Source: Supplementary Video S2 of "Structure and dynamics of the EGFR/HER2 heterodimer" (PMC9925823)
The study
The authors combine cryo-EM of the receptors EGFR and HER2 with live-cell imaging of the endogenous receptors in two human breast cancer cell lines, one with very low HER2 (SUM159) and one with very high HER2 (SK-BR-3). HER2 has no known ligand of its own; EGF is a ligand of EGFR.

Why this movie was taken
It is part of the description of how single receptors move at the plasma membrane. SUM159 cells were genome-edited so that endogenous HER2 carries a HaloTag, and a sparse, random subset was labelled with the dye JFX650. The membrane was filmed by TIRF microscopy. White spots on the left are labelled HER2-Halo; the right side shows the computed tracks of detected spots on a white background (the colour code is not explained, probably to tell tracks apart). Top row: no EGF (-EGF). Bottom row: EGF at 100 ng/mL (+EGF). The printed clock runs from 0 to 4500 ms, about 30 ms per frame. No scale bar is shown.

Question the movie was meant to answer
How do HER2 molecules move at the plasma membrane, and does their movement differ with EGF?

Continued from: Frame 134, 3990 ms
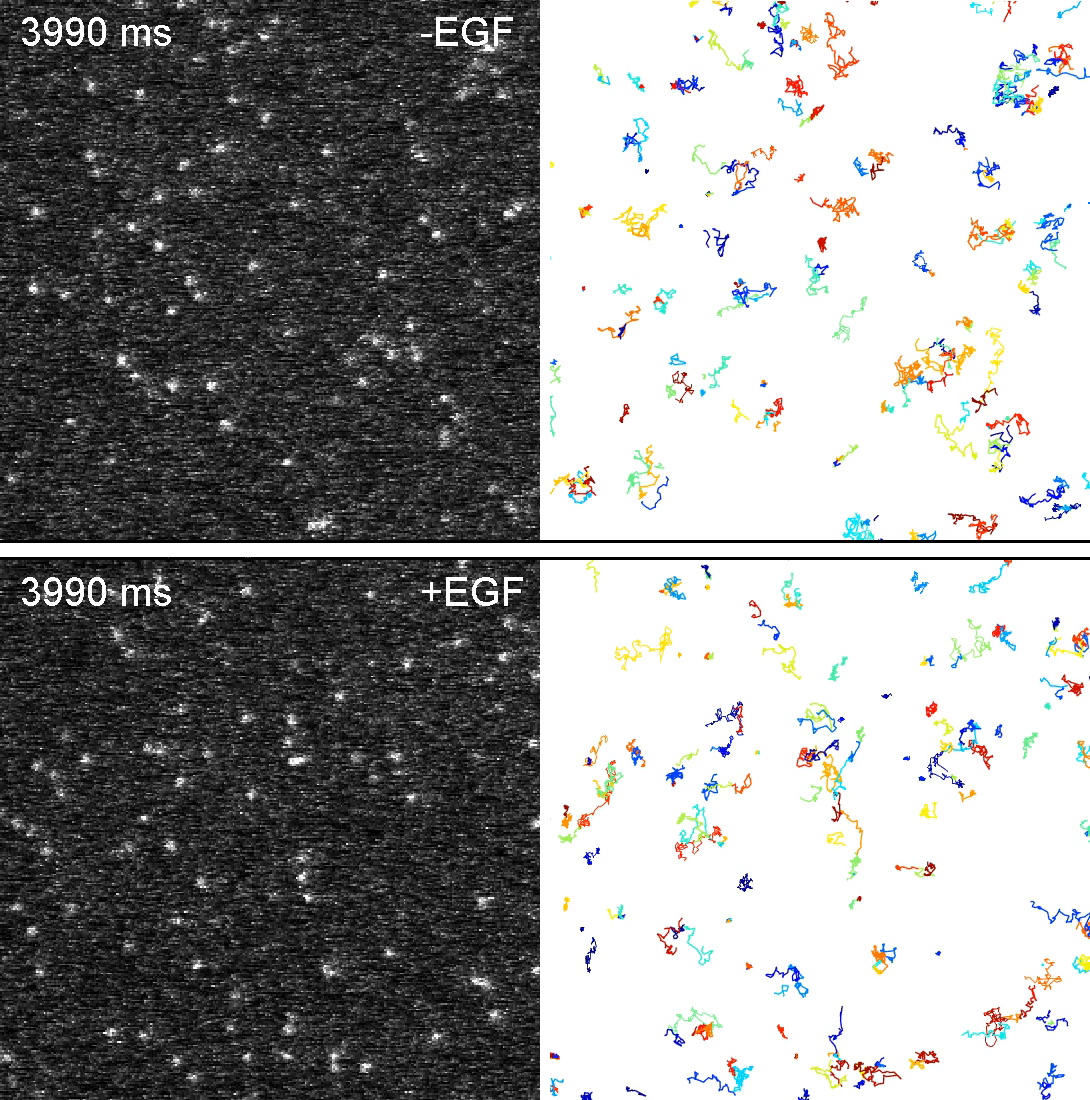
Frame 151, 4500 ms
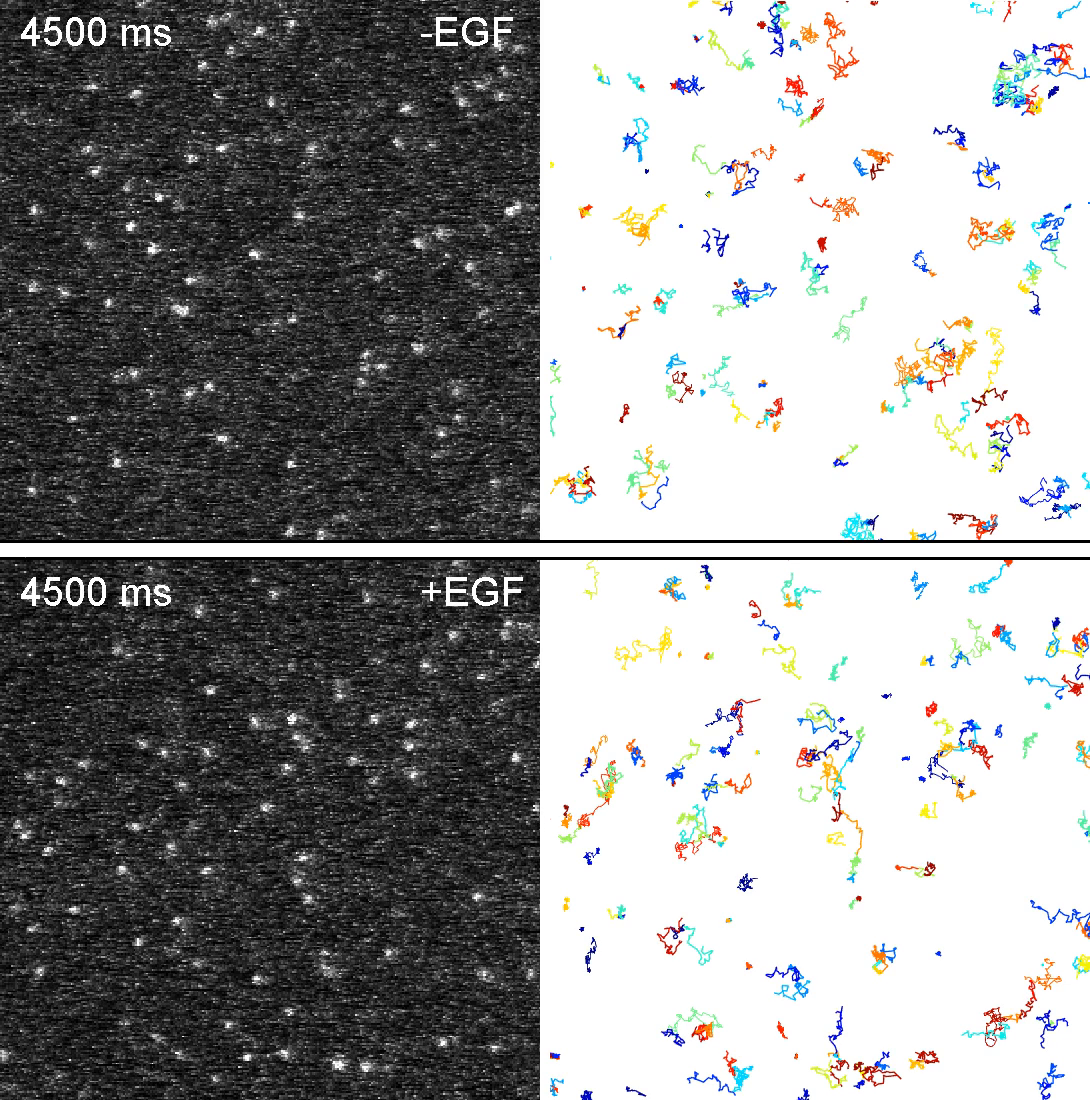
HER2 receptors end the recording as they began, dispersed and exchanging neighbours with or without EGF. Without ligand, two receptors touch from about 4080 ms, fuse into one compact spot around 4260–4350 ms and open again by 4470–4500 ms, a contact of roughly 0.4 s. With EGF, the pair that had touched since about 3750 ms comes apart at about 4140–4200 ms, after a similar time, and drifts on to a clear gap. Contacts of this length therefore need no EGF and are not permanent. Independently moving receptors at this density would produce a few of them by overlap alone, so weak complexes or shared confinement are possible but not required. Other ligand-free receptors draw into one bright spot by 4500 ms, while the cluster that had broadened earlier has divided into two.

Two EGF-treated tracks extend outward from their patches, while most knots hardly grow. Over the whole recording, both populations mix mobile and nearly stationary HER2, but the stationary share is larger with EGF, about 34% of tracked receptors against 20%. The mobile ones diffuse equally fast. Many cells would be needed to attribute this to EGF.

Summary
HER2 spans the membrane once and drifts in the lipid bilayer, where it can meet EGFR or other HER2. Labelled receptors were dispersed at 0 ms with and without EGF, and remained so at 4500 ms, with no more close neighbours than random placement gives. By 510 ms some had traced winding, undirected paths while others retraced small patches. Followed across the recording, the mobile majority spreads in proportion to time from 30 to 480 ms, as in free diffusion, while a slow minority spreads roughly twenty-fold less, probably held by cortical actin, coated pits or partners (none labelled). Neighbours also met and parted. Without EGF, a crowded group gathered and spread repeatedly between 2100 and 2580 ms, three receptors fused at about 2820–2940 ms and opened by 3000 ms, and two stayed in contact at about 4080–4440 ms. With EGF, contacts lasted from about 1620 to 2100 ms, 2850 to 3030 ms and 3750 to 4140 ms, and each ended. Independently wandering receptors at this density would overlap this long several times per recording, so these contacts do not show binding.

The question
The movie answers partly. It shows clearly that HER2 movement is heterogeneous: the spread between receptors is wider than one shared diffusion rate allows. It also shows a modest difference with EGF. Nearly stationary HER2 makes up about 34% of tracked receptors with EGF and 20% without (33 of 104 against 15 of 101 longer tracks, at 25 and 14 separate sites), and mean squared displacement is about a fifth lower, with overlapping uncertainty. The mobile receptors move equally fast. EGF thus seems to add slow receptors rather than slow all HER2, as reported in HeLa cells, where the immobile share rose from 10.5% to 22.7% [PMC10198881]. In the companion recording of EGFR in these cells, displacement falls more than four-fold with EGF, so most HER2 does not follow EGFR into that slow state; capture of a minority by EGF-bound EGFR is a plausible cause that nothing here labels. One field represents each condition, EGF exposure time is unknown, and dye stuck to the glass would also look stationary. Displacements from many cells are needed.

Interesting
First, without EGF, successive tracks pile up in two or three areas, densest by 4500 ms. One holds four to five resolved receptors at once, about 2.5 times the average density, so re-detection of one molecule cannot be the whole cause. It may be a compartment that retains HER2, but a chance crowd would take several seconds to disperse at this diffusion rate. Low confidence. Test: longer recordings and imaging with labelled actin or clathrin before and after actin disruption.

Second, HER2 spots stay in contact for roughly 0.2–0.5 s, with or without EGF; the longest, about half a second, occurs with EGF. This could be weak association or co-confinement, but chance overlap suffices. Low confidence in binding. Test: two-colour HER2 labelling with dwell times compared against a non-interacting membrane protein, plus dimerization-arm mutants and labelled EGFR.

Third, with EGF, several tracks join nearly end to end into a long route, visible at 2190 ms and extended by 3120 ms. It may be a corridor between barriers, or paths split by lost detections. Low confidence; the split path seems likelier. Test: gap-tolerant relinking, and many repeated trajectories over the same membrane.

